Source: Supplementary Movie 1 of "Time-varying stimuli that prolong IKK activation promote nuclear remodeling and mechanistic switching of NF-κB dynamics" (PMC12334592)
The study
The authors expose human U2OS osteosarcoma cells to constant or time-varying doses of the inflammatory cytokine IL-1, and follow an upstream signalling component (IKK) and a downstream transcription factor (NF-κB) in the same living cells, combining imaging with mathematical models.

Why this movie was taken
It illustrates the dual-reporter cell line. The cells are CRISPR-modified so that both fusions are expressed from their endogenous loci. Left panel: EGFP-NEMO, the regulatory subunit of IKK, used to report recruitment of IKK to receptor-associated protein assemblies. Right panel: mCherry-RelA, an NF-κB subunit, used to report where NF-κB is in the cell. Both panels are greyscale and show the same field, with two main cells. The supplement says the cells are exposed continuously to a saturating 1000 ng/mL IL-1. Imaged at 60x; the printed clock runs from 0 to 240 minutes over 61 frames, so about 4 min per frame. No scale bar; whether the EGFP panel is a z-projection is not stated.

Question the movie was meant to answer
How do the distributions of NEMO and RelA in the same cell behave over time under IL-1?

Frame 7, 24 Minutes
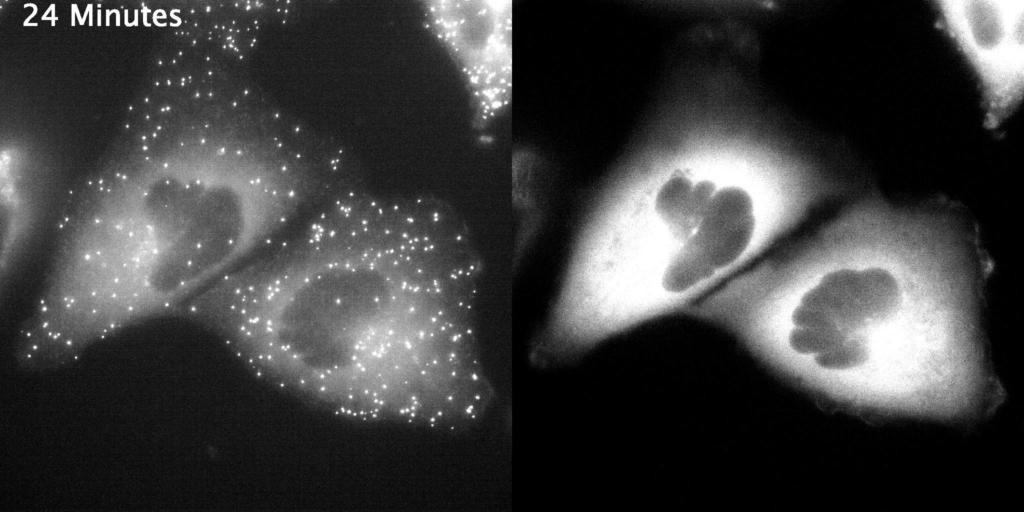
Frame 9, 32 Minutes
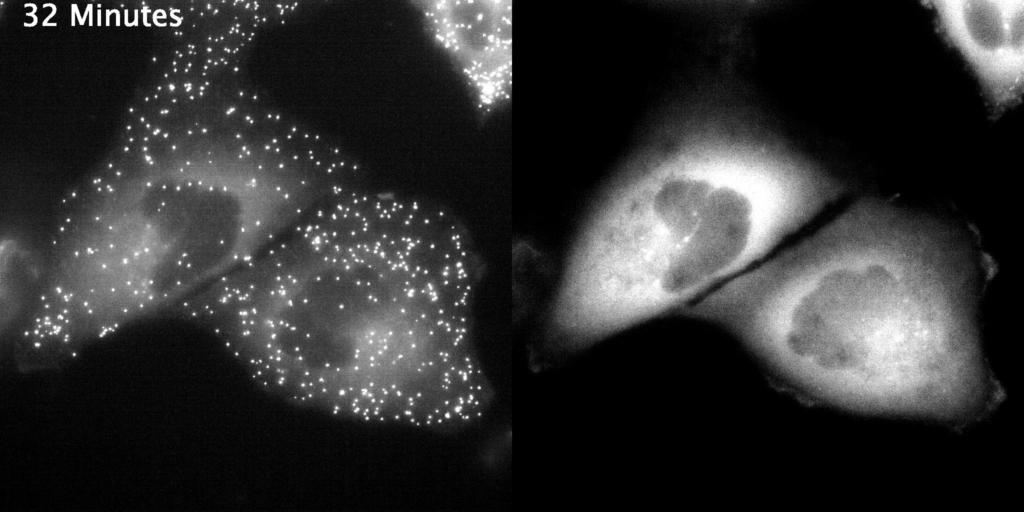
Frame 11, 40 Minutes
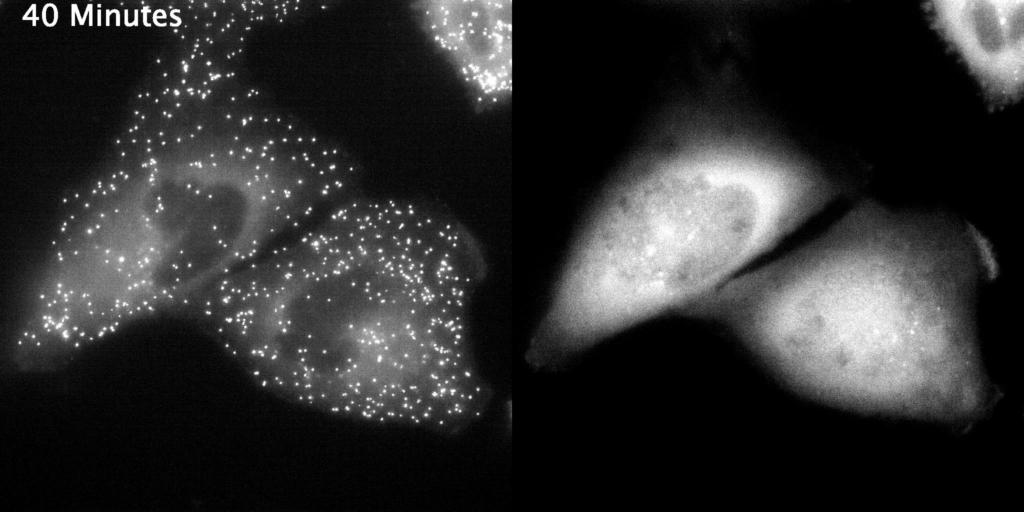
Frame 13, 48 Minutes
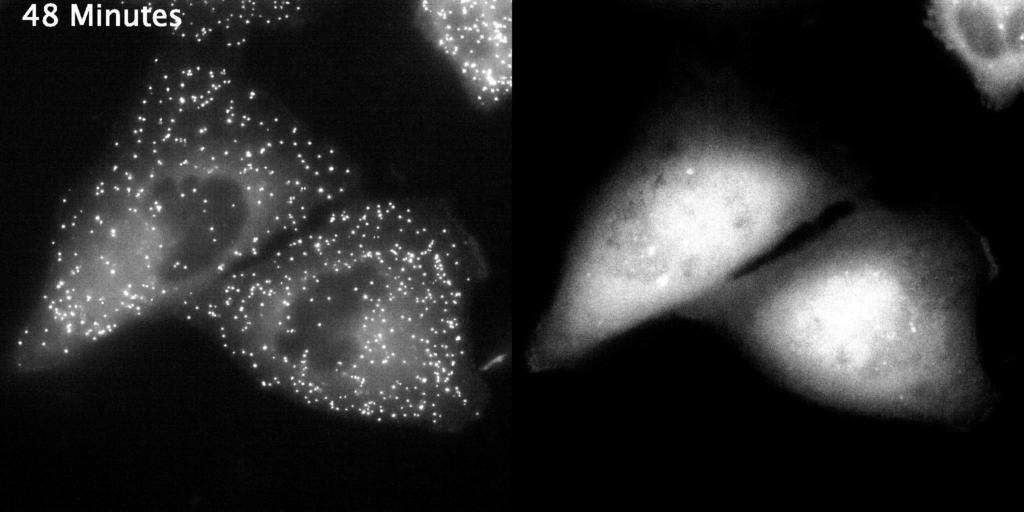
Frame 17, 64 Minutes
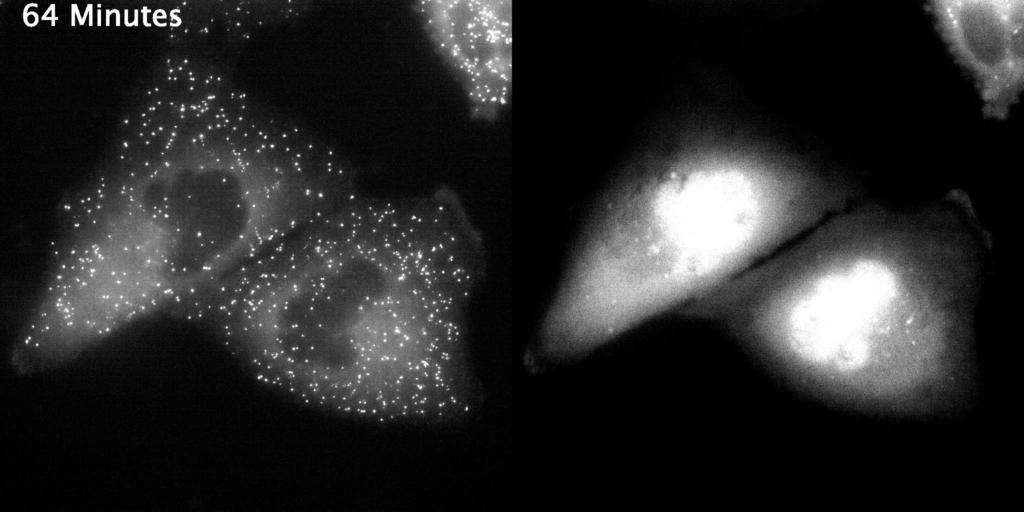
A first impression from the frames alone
A cell with abundant NEMO puncta never imports RelA. Frames show dense NEMO puncta in this cell from about 20 to 24 min, at a time and density similar to the two main cells. Its nucleus nevertheless stays darker than its cytoplasm in the RelA channel to 240 min, while both main nuclei fill and empty. Puncta also remain obvious there past 120 min, so recruitment was not especially brief. In the known pathway, NEMO-rich assemblies should lead to IκB loss and RelA entry. The inference is a block between IKK recruitment and RelA release: little IKK activation, excess IκB, very high RelA relative to active IKK, or stress. The cell is bright and compact and carries rounded buds from clock 0. This would separate assembly from signalling output in a single cell.

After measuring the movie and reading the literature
The edge cell's RelA does leave the cytoplasm
One cell at the picture's edge seemed to sense the signal without moving its NF-κB protein into the nucleus, but its cytoplasm loses and partly regains the protein just as its two responding neighbours do, which suggests that its real nucleus lies just outside the frame and that the dark ovals taken for a nucleus may be fluid-filled spaces.

The decisive tests, the uncropped field and a DNA stain, cannot be run here. Everything below concerns one partial cell compared with two complete ones.

The first reader saw a cell at the upper-right edge that makes NEMO puncta with its neighbours' timing, yet keeps a dark 'nucleus' in the RelA channel throughout. The pixels agree. Puncta rise at 20 min and remain past 120 min. The oval stays at 0.54-0.71 of surrounding RelA in 31 of 31 distinct RelA frames, while both main nuclei rise well above their cytoplasm.

The conclusion does not follow. If IKK recruitment were disconnected from RelA release, cytoplasmic RelA should stay put. Instead RelA relative to NEMO falls to 0.63 of baseline and recovers; the main cells fall to 0.62 and 0.63, and the time courses correlate at 0.94. RelA alone falls to 0.47 and recovers to 0.71. NEMO also dims, so thinning or bleaching contributes, but display gain does not make the dip: it is steady in RelA throughout and in NEMO until a step at 160 min.

The RelA appears to go out of the picture. RelA/NEMO is flat inward from the top border before the response, drops steeply during it (1.26 to 0.71 at 64-88 min), and is nearly flat at the end except across the oval. The edge fails to dim rather than brightening. The main nuclei cast a similar halo, and the edge excess follows their filling and emptying (r = 0.86). This within-frame comparison barely depends on gain or background. I infer a RelA-filled nucleus just beyond the crop.

The two dark ovals lose RelA with the cytoplasm, are much smaller than the main nuclei, change area and show no nucleoli. Vacuole-like spaces fit best, but this is untested: their contrast is close to a resting nucleus. A multinucleate cell with only one importing nucleus is not excluded (7%).

In two other movies, whole cells with puncta and a clear nucleus fill with RelA, by eye. The paper quantifies only the two complete cells; Fig. 1c shows this one uncoloured and cropped, and Fig. 2 does not show it. Published work links NEMO foci to IKK activity and p65 entry, so a normal response is expected.

The finding is most likely a cropping artefact: a partial cell whose visible dark ovals were taken for its nucleus. Separately, the movie clock may run at twice the time axis of Fig. 1c.

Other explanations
1. Block between IKK recruitment and RelA release (first reader), about 5%. For: the oval never fills in 31 of 31 frames. Against: reversible cytoplasmic loss matching both main cells; with IκB intact, cytoplasmic RelA should not fall.

2. Multinucleate or lobed cell: an off-frame nucleus imports, the visible ones do not, about 8%. For: oval contrast resembles a resting nucleus. Against: small, changing ovals without nucleoli; lobes of one nucleus should fill together.

3. Out-of-focus cytoplasm hides filling of the visible oval, about 5%. For: thick, bright cell. Against: oval R/G falls to 0.59 of baseline rather than rising, and its border stays sharp.

4. Excess RelA relative to active IKK, under 5%. For: the cell is bright. Against: NEMO is bright too, UR R/G at time 0 (0.98-1.25) is below main cytoplasm (1.59-1.73), and the fractional fall is equal.

5. Thinning, bleaching or display scaling makes the cytoplasmic fall, about 5%. For: NEMO falls too and its display steps at 160 min. Against: the dip starts by 48 min while both gains are steady, RelA alone recovers, and the spatial gradient is independent of gain.

6. The edge gradient comes from a different, overlapping cell, about 10% for that evidence alone. It would not explain the cytoplasmic loss.

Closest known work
NEAREST OPENED: PMC12334592 (source). Same two complete cells: NEMO puncta followed by RelA entry; same-cell Spearman 0.76 (n = 109) for single pulses, 0.305 (n = 89) for pulse trains, so imperfect coupling is already reported. Left as new: only that the unquantified corner cell also appears to mobilise RelA.
PMC9889916 (opened in passages): IL-1β-induced NEMO foci linked to IKK activation; p65 entered the nucleus in about 80% of wild-type-reconstituted MEFs, so cells without clear entry are ordinary. Differs: fixed MEFs.
PMC3220678 (opened in passages): ambiguous nuclear boundaries in translocation imaging, solved with a nuclear dye, the control missing here. Differs: STAT1 in HeLa.
PMC4329815 (opened in passages): large macropinosome-derived vacuoles in cancer cells, including osteosarcoma cells with activated Ras. Differs: induced vacuolisation, no NF-κB reporter; only a lead for the ovals.
PMC9402427 (not opened; abstract): NEMO droplets in which IKK is activated.
The group's earlier constant-dose paper was not found and not read.

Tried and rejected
1. Oval/ring RelA intensity alone: flat, seems to support the first reader, but cannot tell a non-importing nucleus from a vacuole.
2. Raw RelA in the whole UR cell: falls 152-169 to about 96-98, confounded by thinning, so RelA/NEMO was used, then checked with RelA alone.
3. Red display rescaling: rejected, noise slope constant.
4. NEMO display rescaling: rejected for 0-152 min; a step at 160 min is real, and correcting it does not remove the dip. UR-only noise slopes were mostly not measurable there.
5. Background offset error: ±8 levels leaves the double ratio almost unchanged.
6. Contrast to tell nucleus from vacuole: inconclusive.
7. Total main-cell RelA as a conservation test: unusable, nuclei saturate.
8. Oval outlines fail in frames 57-61; repeated on NEMO, where the last two frames also jump back up (1263, 1553 px), and the red repeat is noisy.
9. Main nucleus A measurements after about 190 min failed because the fixed box slipped off the nucleus.
10. Fig. 1c as a wider field: it cuts the same cell.

